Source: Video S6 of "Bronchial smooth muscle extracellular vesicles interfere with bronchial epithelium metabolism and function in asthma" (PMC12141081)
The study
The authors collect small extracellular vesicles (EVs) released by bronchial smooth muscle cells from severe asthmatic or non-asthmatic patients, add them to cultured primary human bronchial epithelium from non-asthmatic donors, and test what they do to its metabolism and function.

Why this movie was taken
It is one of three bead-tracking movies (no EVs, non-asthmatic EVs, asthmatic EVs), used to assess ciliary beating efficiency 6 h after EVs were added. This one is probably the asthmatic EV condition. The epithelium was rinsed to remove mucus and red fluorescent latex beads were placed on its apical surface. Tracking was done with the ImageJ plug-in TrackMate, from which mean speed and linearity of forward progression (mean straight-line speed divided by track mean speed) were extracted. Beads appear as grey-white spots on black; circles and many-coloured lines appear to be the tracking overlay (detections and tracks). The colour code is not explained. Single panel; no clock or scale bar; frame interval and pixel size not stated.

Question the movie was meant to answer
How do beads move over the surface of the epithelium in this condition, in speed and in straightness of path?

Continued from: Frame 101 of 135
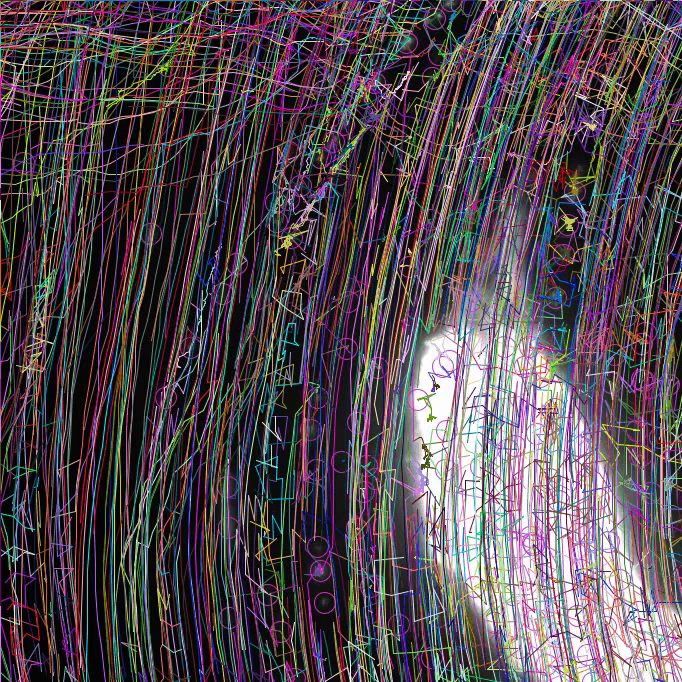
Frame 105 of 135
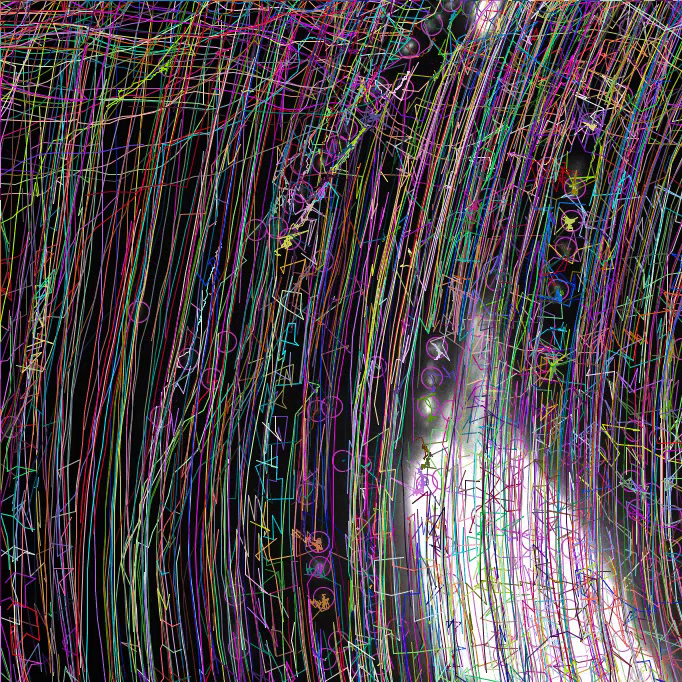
The ciliated epithelium probably keeps sweeping the mass onward, and its passage now tests the mid-field anchors. As its inner flank clears, the row's three upper beads reappear one after another, still held but displaced: they lie about 1 to 2% of the field upstream of where they were before the mass arrived, and the row is about a seventh shorter. They do not rest there. Over the last one or two frames all three move back downstream by roughly half a percent or more, the lower beads farthest, while the trailing shoulder slides on at about 4% per frame. Their tether, perhaps residual mucus bound to cells, therefore outlasted the load. Shortening under the mass followed by re-extension suggests that the ordinary current keeps this strand stretched and that the mass shielded it.

In the side stream, a row of spots is now visible beside its old tracks, strengthening my inference that those beads survived. The mass may have passed above both rows.

Two faint far-side beads advance at roughly 3%. A second bright body enters at the upstream margin in the last two frames, suggesting bulky cargo is still arriving. Two bright held beads beside its entry slip downstream by nearly 1%, so it may already be disturbing them. The downstream row shifts upstream by only about half a percent.

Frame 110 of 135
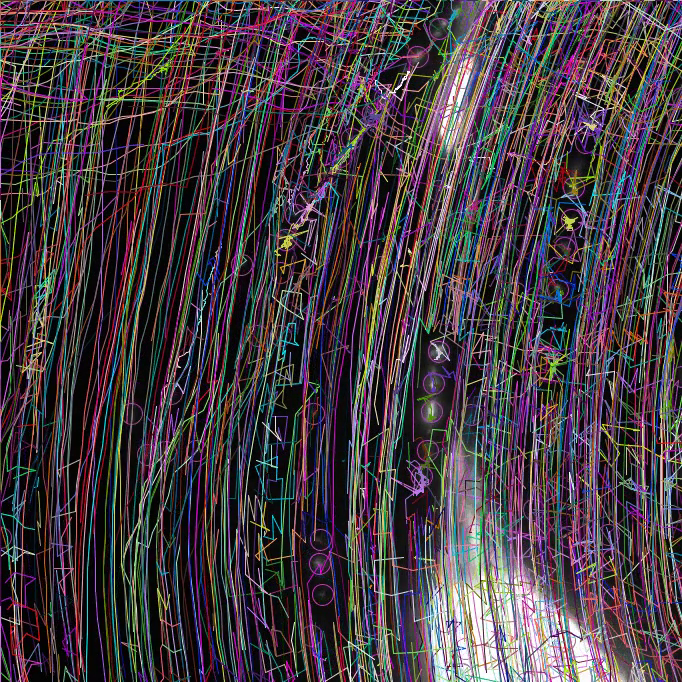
The ciliated epithelium probably keeps clearing the large mass without stalling: its trailing shoulder and tapering tail both recede at about 4% of the field per frame, while a faint far-side bead covers about 3.3%. A load this bulky causes no lasting loss of flow, since the second bright body follows at roughly 3.5% per frame. That body is narrower and stretched along the streamline, as expected for mucus or clumped beads drawn out by the current, though motion blur could exaggerate its length.

The mid-field row keeps re-extending now that the mass has passed: its upper bead moves downstream by about 0.5% of the field and the next two by 0.8 to 0.9%, spread through the interval. This graded recovery supports an elastic strand anchored upstream over progressive detachment, although local cell-sheet movement remains possible.

The second body seems to tug on a different held group. Two bright beads beside its lane near the upstream margin shift nearly 2% downstream as it slides past, yet they are not carried off. Drag through the fluid or contact with a shared mucus film could do this. The side-stream beads remain at their old sites. The downstream row edges upstream by about half a percent, all three beads together.

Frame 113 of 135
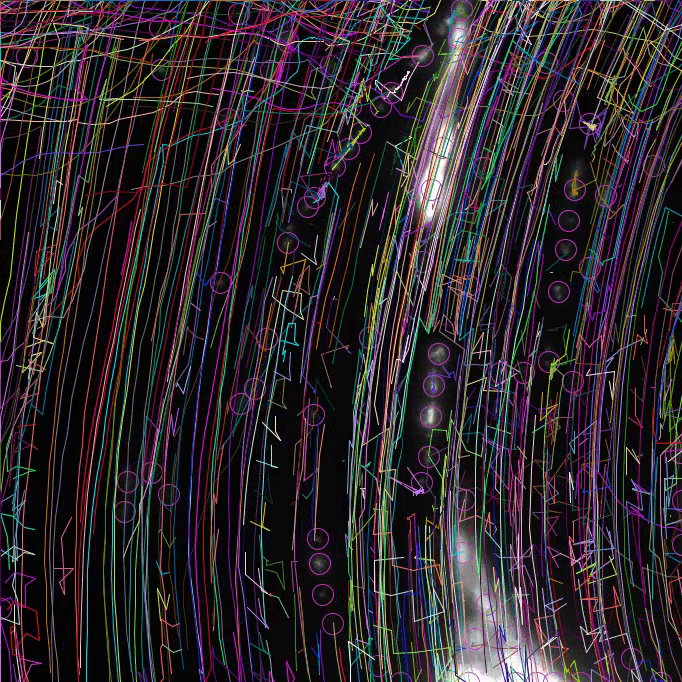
The ciliated epithelium probably keeps up the same current as one load leaves and the next arrives: the first mass's tail and the second body's leading tip advance about 3.3 to 3.6% of the field per frame, and a faint far-side bead about 3.3%. Similar rates for cargo of such different size fit passive carriage by shared ciliary flow.

The mid-field row still stretches downstream. Its upper two beads shift by roughly 0.3 to 0.4% of the field and its brightest bead by about 0.7%, and its brightest bead is now almost back where it lay before the mass. This gradient supports an elastic strand anchored upstream, reloaded as the flow recovers, though cell deformation remains possible. The downstream row barely moves.

In the side stream, at least four held beads are now clear near their old sites, so that row evidently survived. The two bright held beads beside the second body belong to a longer chain lying oblique to the main flow, across the zone of crosswise tracks, so retained rows need not follow the current. Having been drawn downstream, these two now shift about 1% sideways toward the body's lane. A strand sucked or tugged toward passing cargo would do this, but the cause cannot be seen.

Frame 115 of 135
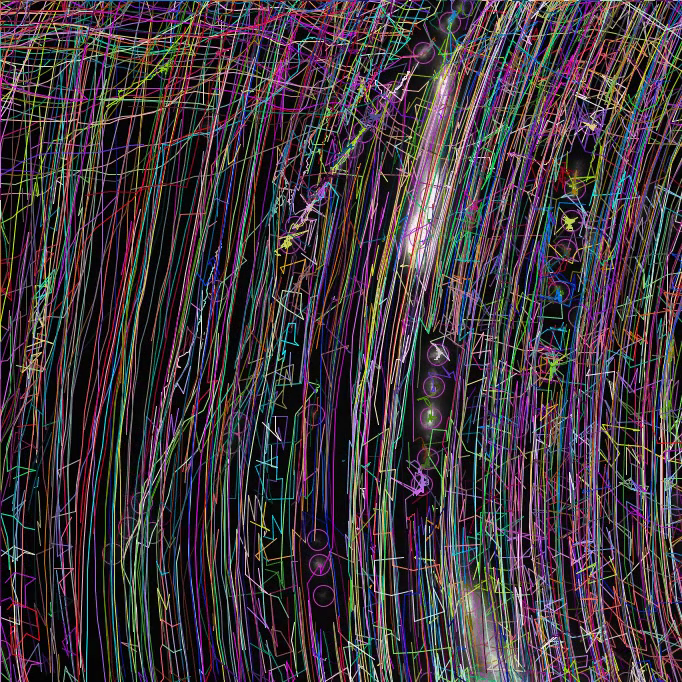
The multiciliated cells probably keep up the same shared current. The second body's leading end advances about 3.5% of the field per frame, and its upstream end, now inside the field, moves at a similar rate. It is therefore a discrete body, and two frames are too few to show whether the flow still draws it out. The first mass's faint tail leaves at roughly 4%.

A loose group of four far-side beads travels together at about 2.5 to 3.3%. This is not a sign of slowing: they are in the upstream part of the field, where earlier beads also covered only about 2.8 to 3.3%, while beads farther downstream ran nearer 4%. The slower pace there probably reflects local drive or bead height.

The mid-field row moves only about 0.1 to 0.2% downstream, too little to confirm renewed stretching, while the downstream row barely moves. The held side-stream beads stay in place. The bright chain beads near the upstream margin shift about half a percent toward the second body's lane as it slides past, so they are anchored but not rigid.

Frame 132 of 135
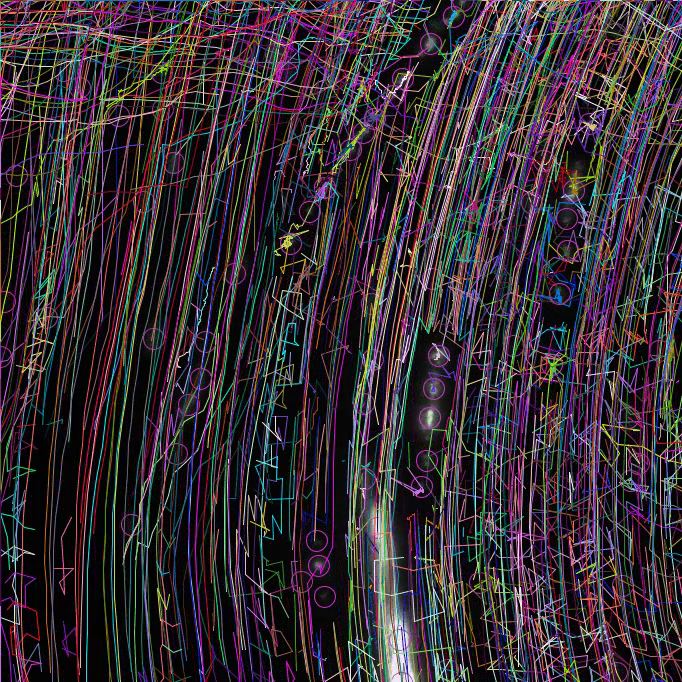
The multiciliated cells probably keep full drive to the end of the recording. The second body's leading edge covers about 3.7 to 4% of the field per frame until it reaches the downstream margin, and its upstream end about 3.7%, with no stall or reversal. The body lengthens by roughly a tenth on the way, as expected if the downstream flow is somewhat faster, though its ends are diffuse.

The body slips between the mid-field and downstream held rows, yet neither row shifts by more than about 0.3% of the field, and the side-stream beads stay held. The oblique chain near the upstream margin behaves differently. Once the body has passed, at least three of its upper beads retreat upstream together, toward the margin, by about 1.5 to 2.5% of the field, while its lower end stays put. Having been drawn downstream by the approaching body, the chain now rebounds, which fits an elastic strand. Response to bulky cargo therefore depends on the strand and its distance from the lane, and does not require a load as large as the first mass.

Efficient, directed transport thus coexists with very local anchorage, perhaps by residual mucus; whether EVs contribute cannot be judged without the comparison movies.

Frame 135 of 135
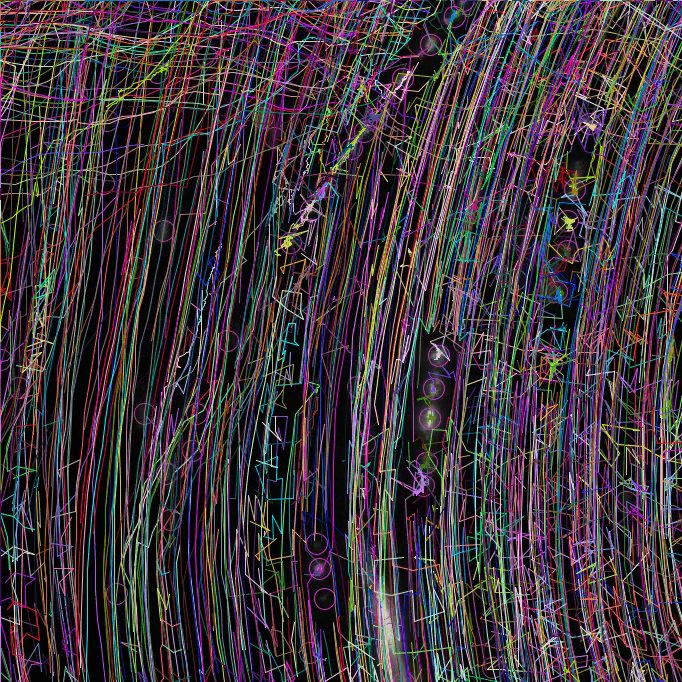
The multiciliated cells probably keep driving the same current to the last frame. Two far-side beads cover about 3.3 and 3.7% of the field per frame in smooth, nearly equal steps, while the second body's trailing end moves at roughly 4% and fades towards the downstream margin. The body is therefore cleared as readily as single beads, without stalling.

Once it has passed, the mid-field row and the held side-stream beads remain in place. The downstream row creeps only about 0.3 to 0.6% downstream, mostly before the final frame. This could be slight loading of its tether, but it is close to localisation error.

Across the recording, this epithelium shows sustained, nearly straight transport with small, durable sites of retention, probably residual mucus or adhesion to cells. Held beads and linking errors would lower measured mean speed and linearity, so those averages may understate the flow. Cilia are not visible, passive drift remains possible, and any EV effect needs the comparison movies.

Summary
In airway epithelium, multiciliated cells use dynein-driven, asymmetric strokes to push surface fluid one way when their polarities align. Cilia are not visible here, but the beads suggest that this system, probably under asthmatic EVs, kept working throughout. From frames 1 to 135, main-stream beads followed long, gently curved, nearly parallel paths, mostly covering 3 to 4.5% of the field per frame, without stalls or reversals and generally faster downstream. A few beads near the upstream margin drifted crosswise at only 1 to 2%. Small rows of beads stayed held within the flow, probably on residual mucus or adhering to cells, and a few others crept.

A large saturated mass, probably clumped beads or bead-loaded mucus, entered shortly before frame 79 and crossed at the ordinary pace. As it passed the mid-field row (frames 90 to 104), that row retreated upstream and shortened, then re-extended by about frame 114. Side-stream beads reappeared at their old sites. A second, narrower body entered near frame 104 and was leaving at frame 135; an oblique chain of held beads beside its lane was drawn downstream, then rebounded. The drawn tracks are a fixed summary of the recording, only partly redrawn in some frames, so their density says nothing about speed.

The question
This movie answers the question partly. Mobile beads move steadily and nearly straight along one shared axis, typically about 3.3% of the field per frame on the far side and about 4% nearer the side stream and farther downstream. A minority barely advance (compare the held rows in frames 1, 28 and 135), and the crosswise beads show that direction is not uniform.

Absolute speed cannot be given without pixel size and frame interval. Held beads and mislinked, zigzag tracks would bias average speed and linearity. In the two companion tracking movies, followed beads typically cover about 0.8 and 1.1% of the field per frame, three to four times less than here. This would mean faster transport only if frame interval and magnification match, which is not stated; each condition is one field, and passive drift is not excluded. The study's movie captions report faster ciliary beating with asthmatic EVs (14.6 against 11.3 Hz), a smaller difference than that.

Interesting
1. The held rows seem elastically anchored. The mid-field row lengthened by roughly a tenth over the first 85 frames, shortened by about a seventh as the mass passed (90 to 104), then re-extended (104 to 114). The oblique chain slid about 2% of the field downstream as the second body approached (103 to 109), then retreated (113 to 134). Mucus strands attached to cells and kept taut by the current could do this. Confidence: high for the reversible movement, low for mucus. Test: label MUC5AC and MUC5B, then repeat after a mucolytic such as DTT.

2. The large mass travelled at single-bead speed (frames 79 to 113) and left held beads in place. It may ride in fluid above a retaining layer, so ciliary load is small. Confidence: moderate for speed, low for height. Test: fast confocal depth imaging with beads of different sizes.

3. Near the upstream margin, slow crosswise beads and faster main-stream beads pass through the same place (frames 36 to 45). This argues against a simple boundary between ciliary domains and suggests layers moving differently at different heights; in other ciliated samples bead speed changes with height above the cilia (PMC5510807). Confidence: high for two directions, low for the cause. Test: depth-resolved bead tracking with high-speed imaging of the cilia below.

